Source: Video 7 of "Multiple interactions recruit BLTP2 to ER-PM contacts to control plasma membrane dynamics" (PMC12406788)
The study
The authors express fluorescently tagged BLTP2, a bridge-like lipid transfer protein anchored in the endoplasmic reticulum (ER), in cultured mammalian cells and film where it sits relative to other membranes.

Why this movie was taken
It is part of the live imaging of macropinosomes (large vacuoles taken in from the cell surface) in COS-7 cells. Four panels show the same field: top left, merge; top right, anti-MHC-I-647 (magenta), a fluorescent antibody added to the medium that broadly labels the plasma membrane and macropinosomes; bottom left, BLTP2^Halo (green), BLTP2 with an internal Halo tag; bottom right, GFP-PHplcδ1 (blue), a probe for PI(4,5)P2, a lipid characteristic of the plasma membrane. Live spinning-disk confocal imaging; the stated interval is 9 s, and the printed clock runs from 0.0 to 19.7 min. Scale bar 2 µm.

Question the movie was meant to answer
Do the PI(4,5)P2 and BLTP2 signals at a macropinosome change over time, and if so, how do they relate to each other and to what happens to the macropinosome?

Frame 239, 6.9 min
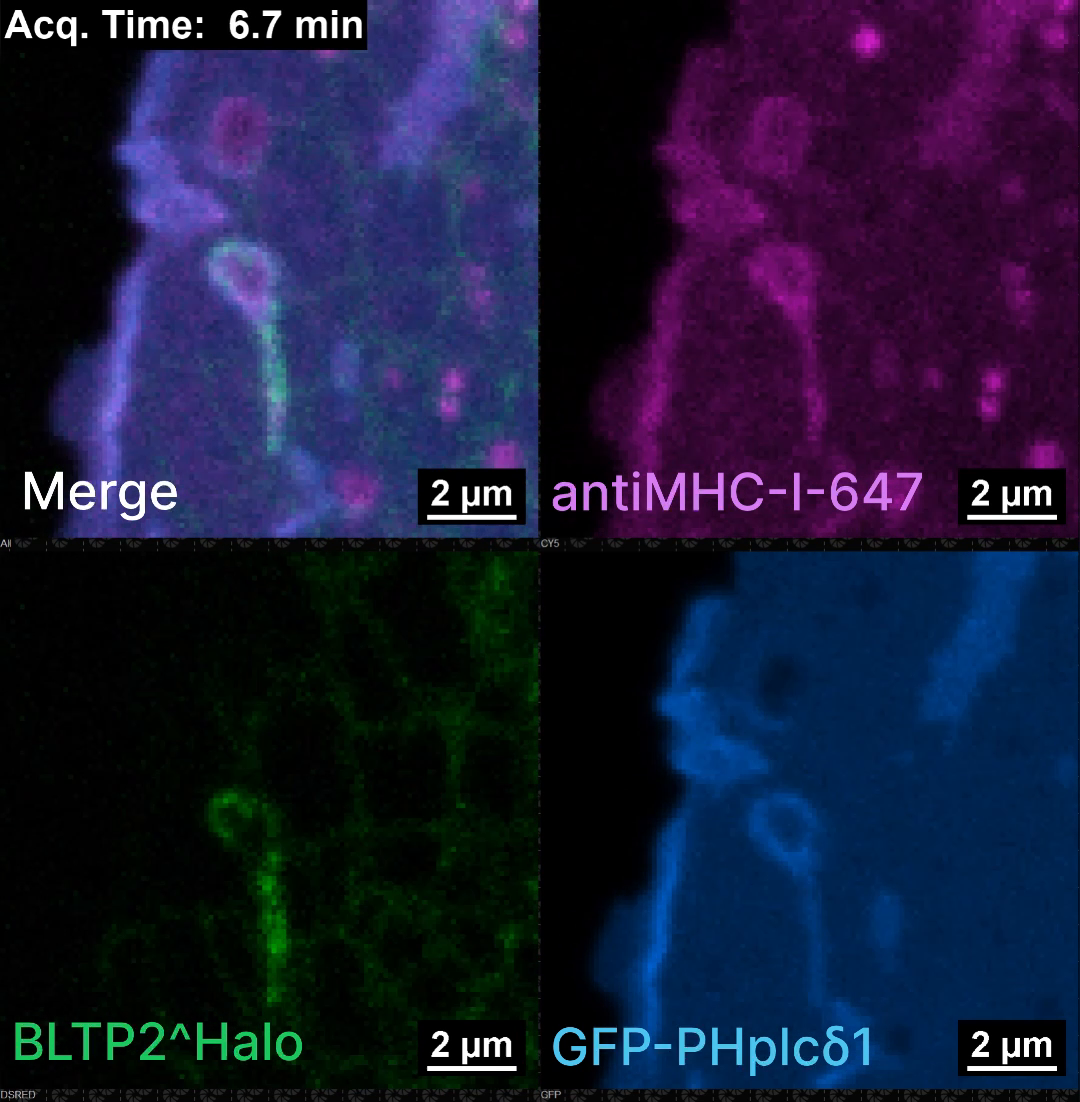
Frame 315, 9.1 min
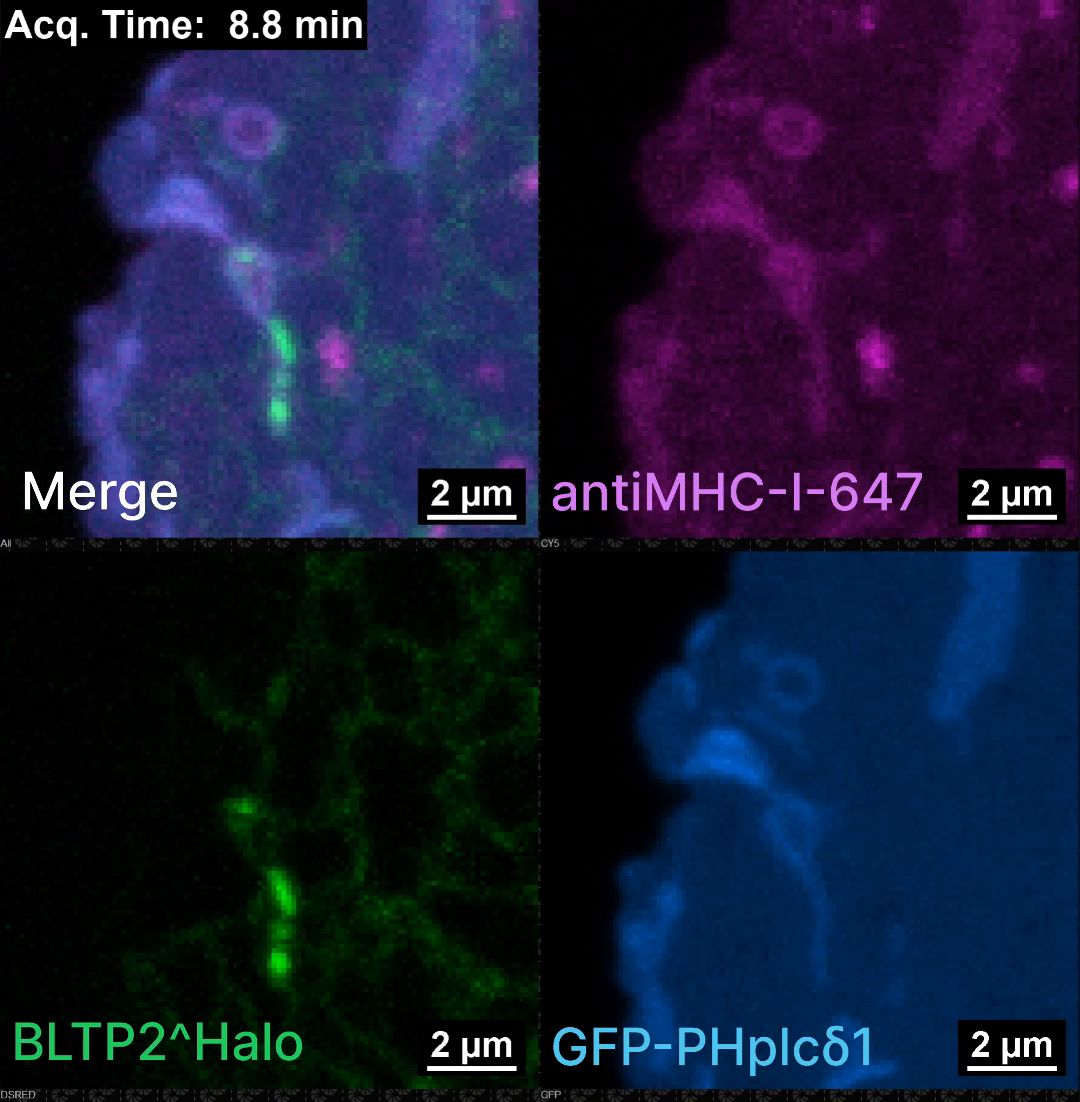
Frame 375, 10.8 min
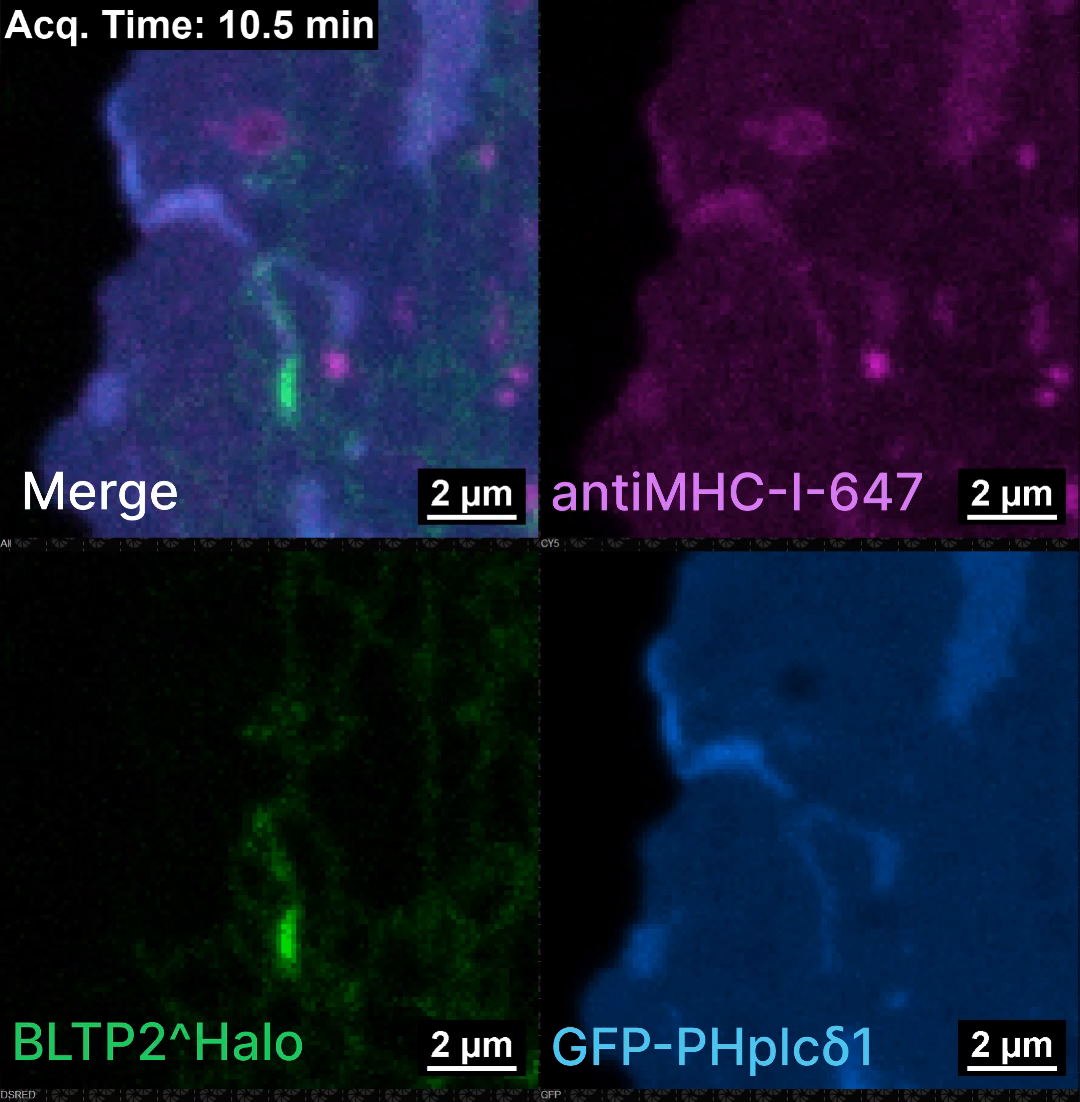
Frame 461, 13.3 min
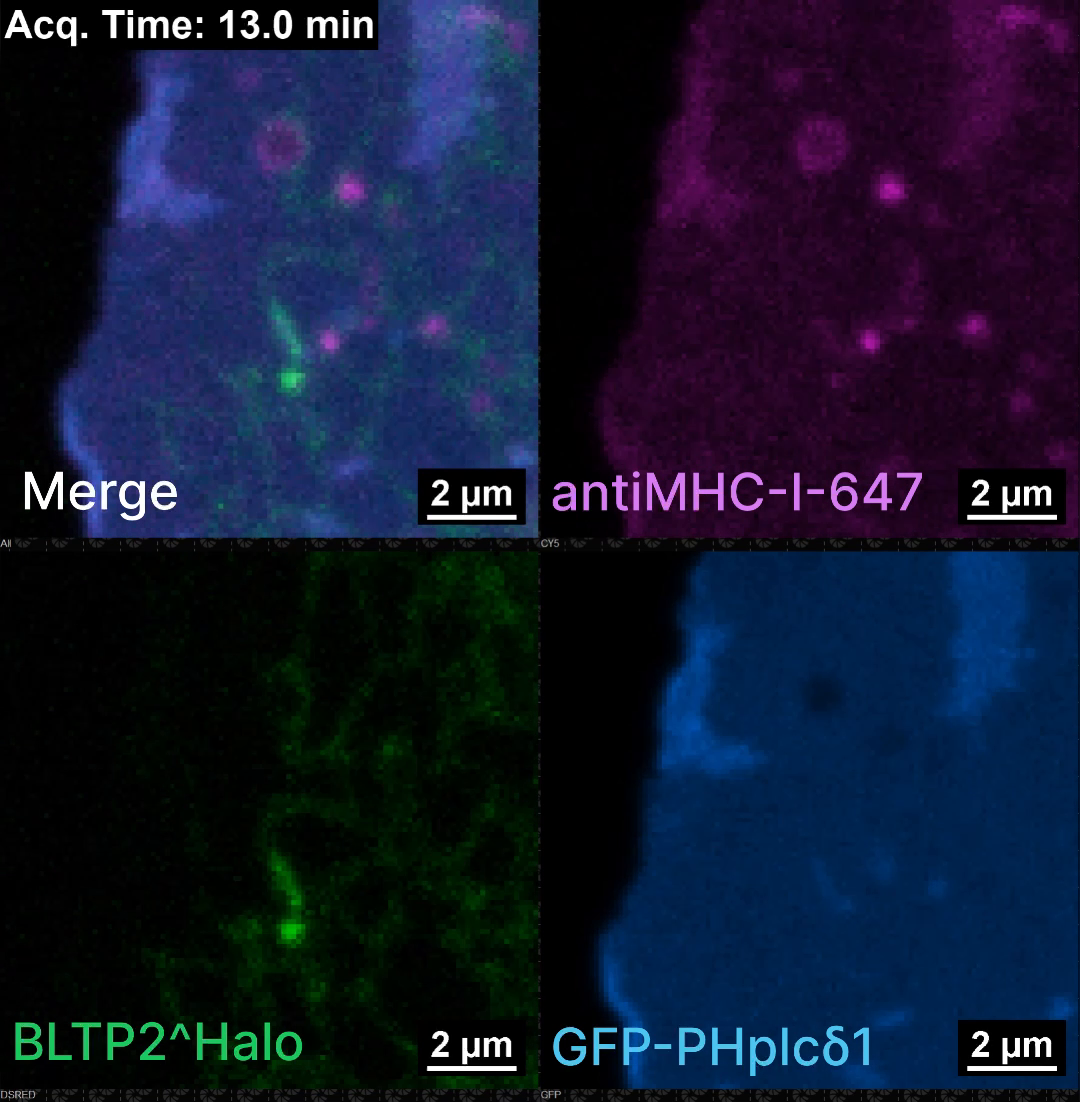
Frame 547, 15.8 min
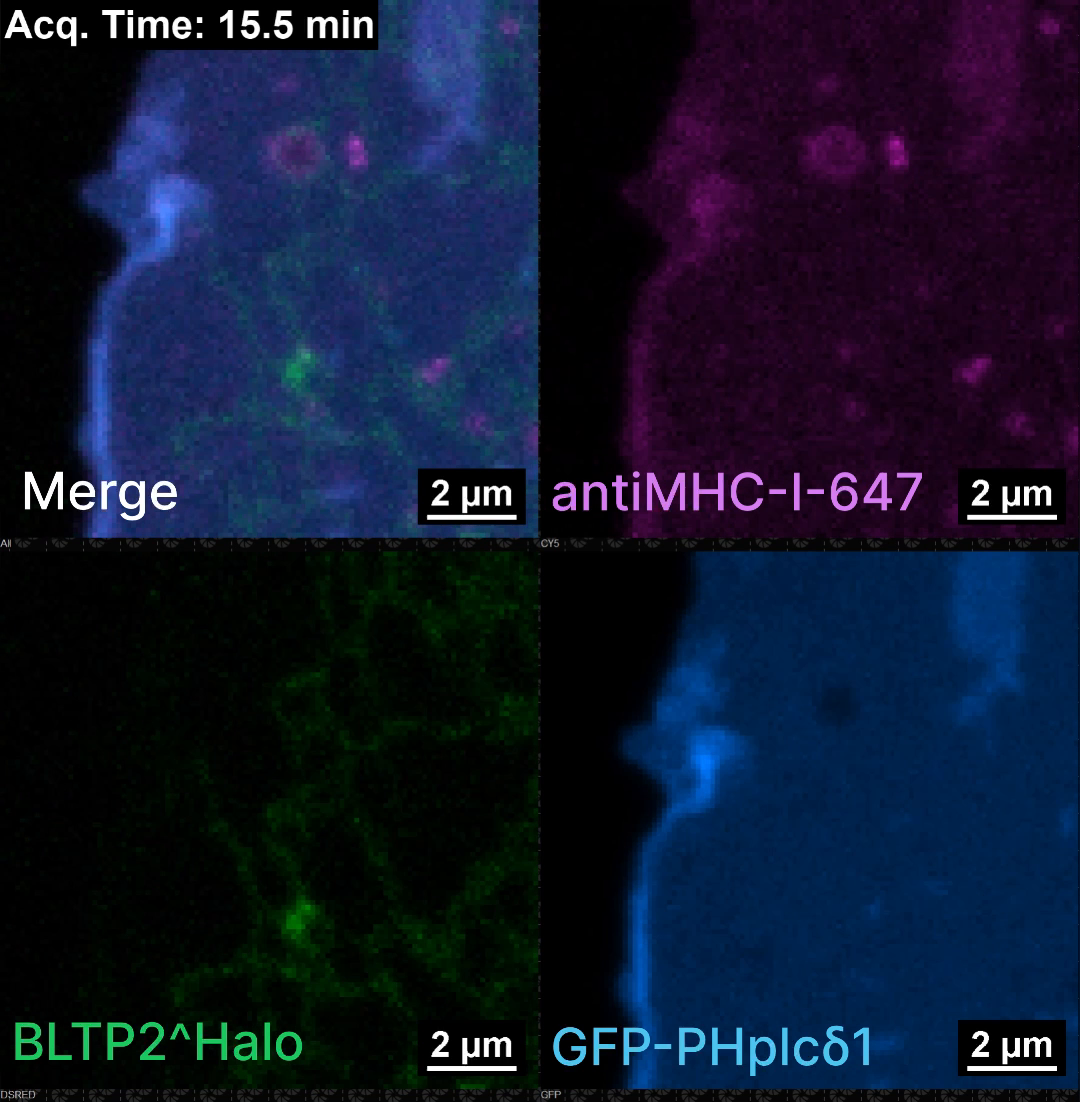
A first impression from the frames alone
BLTP2 distinguishes two sibling tubules from the same vacuole. Seen: the later tubule is clearly PHplcδ1-positive, but BLTP2 stays on the first tubule and the branch side and does not visibly accumulate on the second. Both have the same origin and a thin shape. Inference: neither PI(4,5)P2 nor tubular shape is enough. The determinant could be a patchily distributed adaptor or curvature protein, another lipid, exact tubule diameter, a limited BLTP2 pool already held by the first tubule, or ER access.

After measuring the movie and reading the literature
Lipid-transfer protein marks one of two sibling tubules
In one filmed cell, a swallowed vacuole rejoining the cell surface put out two thin tubules carrying the same surface-lipid signal, but the lipid-transfer protein BLTP2 gathered strongly on the first and stayed near background on the second for about three minutes.

What is missing first: the test that would name the cause, a PI4P or adaptor probe with an independent ER marker on many branched vacuoles, cannot be run on these data. The count is one tubule pair on one vacuole in one cell.

In that cell a macropinosome loses its PI(4,5)P2 probe, regains it around frame 201, and puts out a long thin tubule that gains BLTP2 within about 30 s. About three minutes later the shrinking vacuole sends out a second tubule, positive for the same lipid probe and for anti-MHC-I.

The first reader's observation holds. Over 22 time points BLTP2 above background is 86 on the first tubule and 4 on the second, while the lipid probe is 20 and 28. The second tubule is not blank: it sits slightly above its flanks in 21 of 22 frames, but never reaches the 95th percentile of random ER placements and does not rise with time. The late Y is not the original fork: the second tubule folds back and touches the first.

A second vacuole in the field supports the narrow claim. It regains the lipid probe for about 1.5 min and loses it again with no BLTP2 on its rim. So here PI(4,5)P2 return was not enough, on one tubule and on one of two vacuoles.

Why is untested. A limited pool is unlikely, since ER signal is steady and the first tubule is already losing BLTP2. ER-level signal lay on both paths beforehand, but other measures favour the first tubule, so contact area stays open. Width stays open too, because the second tubule broadens. Late birth fits, yet in Video 8 a long tubule still gains BLTP2 late.

Replication is weak: 0 of 3 macropinosome movies shows another clean pair. Video 8 offers an analogue, lipid-rich prongs poor in BLTP2 beside a BLTP2-bearing tubule.

The source paper partly contains this. Fig. 7B at +544 s catches the second tubule's start, unremarked; Fig. 3I pictures BLTP2 on one arm of a branched tubule; and Figs 3 and S4 give the principle that PI4P and adaptors matter beyond PI(4,5)P2. It does temper the paper's suggestion that PI(4,5)P2 acquisition is the likely key trigger on macropinosomes: possibly needed, not sufficient in this cell.

Verdict: a real asymmetry, seen once, and a new case of a known kind.

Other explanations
1. Too little ER contact on tubule 2 (20%). Against: before emergence an ER-level signal is centred on both paths, averaging 8.0 above flanks for tubule 2 and 9.7 for tubule 1 (profiles). For: random-placement percentiles favoured tubule 1 (about 0.85 vs 0.55), and only about half of tubule 2's length lies within about 0.2 um of ER-level signal. BLTP2 itself is the ER marker here.
2. Late birth, after a recruitment window (30%; overlaps with the best explanation). For: tubule 2 appears over 3 min after PH return, during net BLTP2 loss. Against: n = 1; in Video 8 the long tubule's BLTP2 is still rising between frames 491 and 531 (12.7 to 24.1), though that tubule formed early.
3. Limited BLTP2 pool (8%). Against: ER signal flat, tubule 1 losing BLTP2.
4. Different width (20%). For: tubule 2 broadens distally from frame 363. Against: already BLTP2-poor while thin, frames 325-353.
5. Tubule 2 is a fused vesicle or captured tubule, not a sibling (10%). For: an MHC spot near its tip at 311-327. Against: PH is continuous with the vacuole.
6. Artefact (below 5%): registration, repeats, saturation and focus checked.

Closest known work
PMC12406788 (source, opened): nearest. Same: PI(4,5)P2 and tubule shape alone do not suffice on HeLaM and BAR-induced tubules; one BLTP2-positive arm of a branched tubule is pictured. New here: the contrast between two tubules of one recycling macropinosome, measured over time, with PH higher on the empty one.
PMC11839039 (preprint of the same work, opened, word search): heterogeneity along a tubule, BLTP2 only on its distal part; no hit for 'branch', 'second tubule' or 'kiss'.
PMC8325962 (JIP4/Phafin2 on macropinosome tubules, opened, word search): the five phrases about unequal tubules had no match; different protein and PI3P-dependent.
PMC12270902, PMC8203412, PMC10053439: abstract openings only; none describes unequal BLTP2 on sibling tubules.

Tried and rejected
Limited pool: not favoured. Complete ER absence: not favoured, since both paths had an ER-level signal. The stem under the forming vacuole as a BLTP2-free comparator: rejected; a first line missed its PH ridge, and on the ridge BLTP2 reads 13.5 +/- 6.8 above flanks, raw 27.3, n = 16 frames, which is higher than tubule 2 and not distinguishable here from dense ER nearby. Arm-by-arm scoring of Videos 5 and 6: no PH channel. Clean replicate of a sibling pair: none found. Five searches: no paper on unequal BLTP2 on sibling tubules.

